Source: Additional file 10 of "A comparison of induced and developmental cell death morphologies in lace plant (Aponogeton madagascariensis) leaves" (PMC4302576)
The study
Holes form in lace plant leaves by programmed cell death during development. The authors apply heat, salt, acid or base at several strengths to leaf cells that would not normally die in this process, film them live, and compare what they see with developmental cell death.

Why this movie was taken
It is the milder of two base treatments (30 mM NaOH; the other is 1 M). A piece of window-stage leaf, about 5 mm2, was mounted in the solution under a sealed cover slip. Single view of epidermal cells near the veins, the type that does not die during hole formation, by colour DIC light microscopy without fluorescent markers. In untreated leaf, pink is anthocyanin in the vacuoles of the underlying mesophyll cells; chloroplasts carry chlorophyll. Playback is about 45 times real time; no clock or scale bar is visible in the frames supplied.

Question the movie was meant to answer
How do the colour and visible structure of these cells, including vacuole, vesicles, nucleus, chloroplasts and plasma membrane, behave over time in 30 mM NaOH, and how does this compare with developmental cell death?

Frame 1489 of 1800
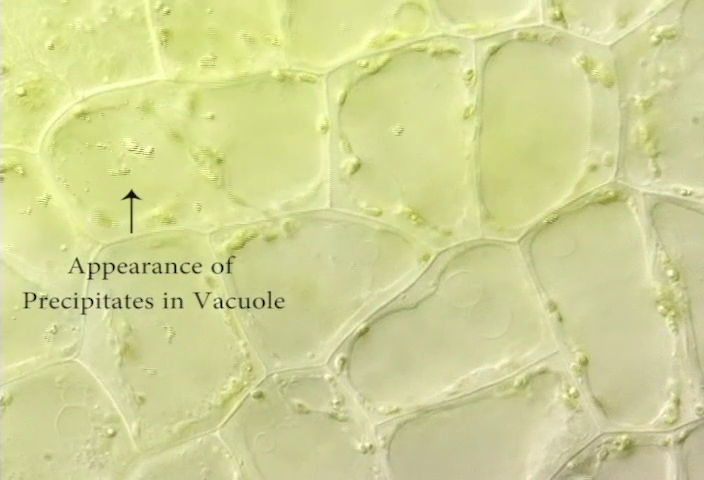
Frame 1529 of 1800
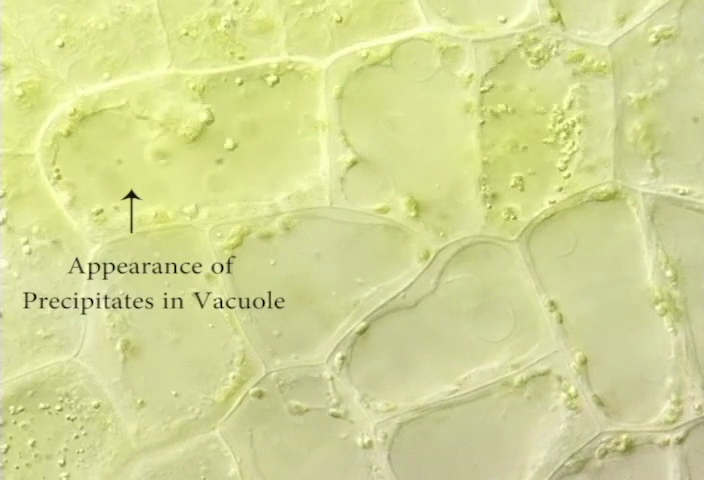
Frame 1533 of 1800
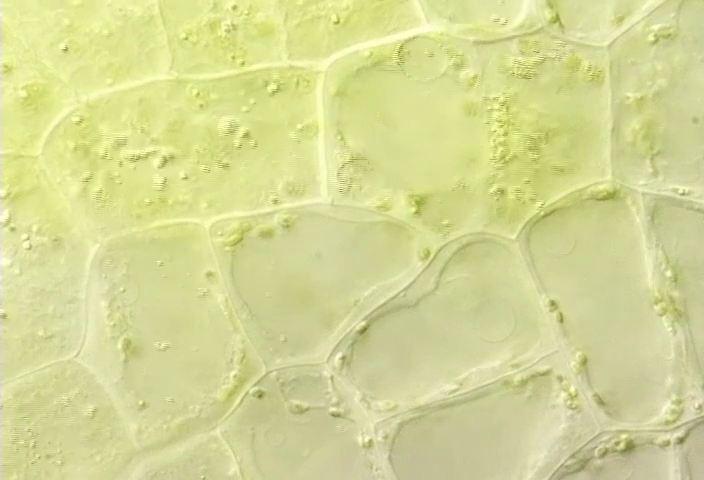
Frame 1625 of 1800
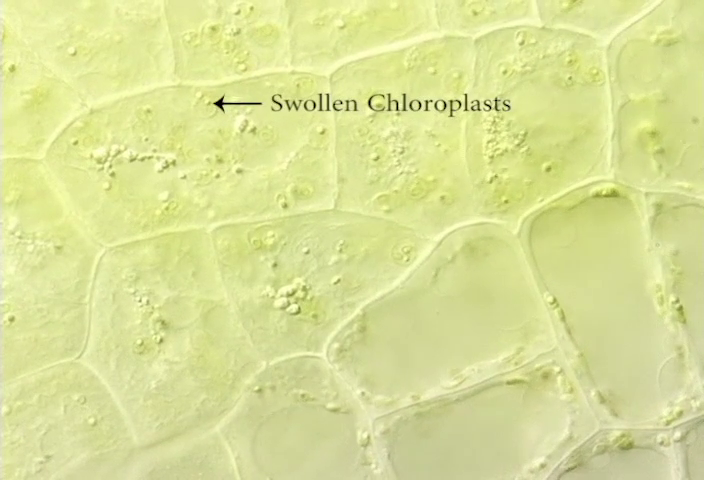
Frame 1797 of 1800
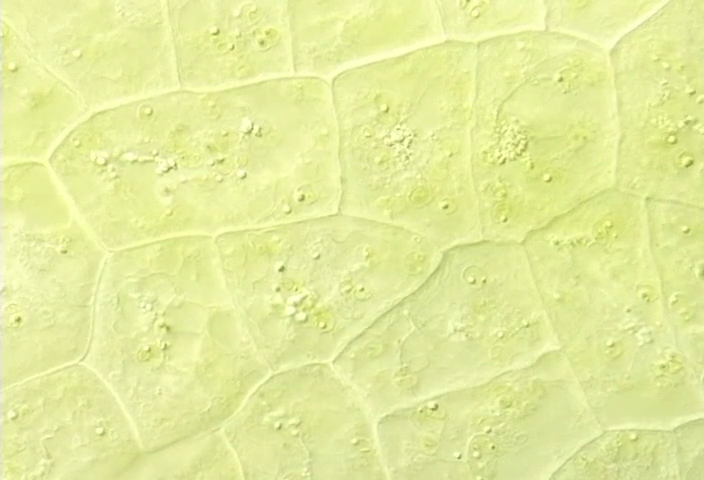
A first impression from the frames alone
Yellow-green is strongest in intact vacuoles and pales when the vacuole breaks. At 1540 the cell still holding a rounded vacuole is more saturated than the just-collapsed labelled cell. At 1591, after its own failure, it looks much like its neighbours. The far-right cell repeats this: deep yellow-green at 1745 beside paler collapsed cells, then near their tone at 1797. If the colour lay only in mesophyll anthocyanin below, breaking an epidermal tonoplast should not lighten it. This suggests that part of the yellow chromophore is dissolved in epidermal sap (perhaps flavonoids or phenolics ionised by alkali) and is diluted or leaks at rupture. Pigment loss at rupture could then serve as a marker-free permeability readout.

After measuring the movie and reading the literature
Leaf vacuoles flash yellow in alkali before bursting
In one movie of lace plant leaf in dilute sodium hydroxide, all nine measured cells turned briefly yellower around the time their vacuoles failed and then paled again, though the pigment responsible was not identified.

What would settle the cause was not available: no peeled epidermis, no spectrum, no pH dye. The acid control also went partly against the idea, and the 30 mM sheath movie was viewed but not measured.

The first reader saw deeper yellow-green in intact vacuoles than in collapsed neighbours and proposed pigment dissolved in epidermal sap. As a standing difference this is wrong. Most intact cells sit at or below the frame median, and the vacuole named at 1540 was darker than its neighbour, not yellower. Bright DIC relief looks paler in this footage and exaggerates the contrast.

What is there is a pulse. In 9 of 9 cells ln(G/B) rises 0.04-0.12 and then falls 0.03-0.07, each cell at its own time, while distant cells change little. Eight of nine exceed the 99% level of a null drawn from other cell-times, but only five exceed its maximum; D is weakest. Peaks were picked within chosen windows, which favours them. Blue is the main loss. In four cells viewed closely (E, F, G, H) yellow appears while the vacuole outline is intact and goes as it collapses; four agree at coarser spacing and C is unresolved. Only A and G return to their starting level. By eye, the change lies within the vacuole outline.

In 1 M NaOH, 4 of 4 cells tested show a sharp yellow step, and in 3 of 4 it coincides with clearing of fine precipitate, which argues against scattering. Paling afterwards is weaker evidence: 3 of 4 are lower 45 frames later, one of them only slightly, P1 is not, and a further cell does not clearly pale.

Salt gives no cell pulse in 6 boxes. Weak acid gives a fall of alkali size in 2 of 8, so pigment released from dying cytoplasm or mesophyll remains possible, as does concentration by vacuole shrinkage; a fixed edge was shown in one cell only.

The best reading is still a solute in the epidermal sap that yellows in alkali, at about even odds. Alkali yellowing of flavonoids is established knowledge; its presence here is inference. The source paper already reports blue/green before clearing, precipitates and a vacuolar pH rise, crediting mesophyll anthocyanin; its Figure 4 shows only start and end. The cell-timed yellow pulse was not found there or in eight searches. It is a modest new case. If peeled epidermis stays colourless in NaOH, the reading is wrong.

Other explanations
1. Vacuole shrinking or rounding concentrates a colour already there (15%). FOR: A, B and D draw away from the wall. AGAINST: 1 cell only, E, whose edge hardly moves from 1552 to 1567 while the interior goes from about 0.36 to 0.43-0.46. Depth cannot be measured, so not excluded.

2. Chloroplast pigment or vesicle contents entering the vacuole (13%). FOR: vesicles fuse then; 2 of 8 acid boxes overshoot too; E loses a little red. AGAINST: chlorophyll should cut red more than seen in most cells.

3. Underlying mesophyll changes colour (12%). FOR: explains the slow tissue-wide drift and C's later rise without collapse. AGAINST as the pulse: timing and outline follow the epidermal cell. Single focal plane, so not excluded.

4. Light scattering by precipitate (5%). FOR: precipitates appear in the same seconds. AGAINST: in 1 M NaOH yellow steps as granules clear in 3 of 4 cells; green loss is at most about a fifth of blue loss, against about half expected for very small particles.

5. Display or DIC tone (5% for the rise). FOR: explains much of the still-frame contrast. AGAINST: green hardly changes during the rise.

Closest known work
Nearest opened: PMC4302576 (source). Same movie, same idea that vacuolar sap turns alkaline before collapse, same precipitates. Left as new: the cell-timed yellow pulse, its paling, and in 1 M NaOH its coincidence with clearing of precipitate.
PMC3466136 (opened in parts): developmental death in lace plant; suggests an early change in tonoplast permeability could cause anthocyanin colour change. Same link of colour and permeability; no alkali, no pulse.
PMC5486552 (opened by keyword): says lace plant anthocyanin lies in mesophyll; mentions phenolic rings; no epidermal flavonoid in the passages read.
PMC5698242 (abstract only, not opened): rice aleurone light yellow with NaOH/KOH as a colour test; same kind of chemistry, not single vacuoles.
PMC6963288 (abstract only, not opened): onion epidermal vacuolar anthocyanin; no alkali or rupture.
Eight searches found no paper on a yellow pulse before tonoplast failure.

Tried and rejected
A 40-pixel tile scan across four movies did not work as a control: tiles mix walls, chloroplasts, labels, exposure jumps and clipping, and the acid movie scored highest (90% level 0.149 against 0.065 in the main movie, 36-frame window). Replaced by hand-placed boxes, where acid still gave 2 of 8. The first reader's 1540 hue comparison was rejected. Texture against yellow at 30 mM was spoiled in places by labels, interlaced frames and floating aggregates, so the precipitate order rests on 1 M NaOH, 4 cells. The red-to-green ratio shows no consistent step at rupture. The sheath movie was viewed but not measured, for lack of calls. My earlier wording that all but one of the 1 M cells paled clearly was too strong and is corrected here.

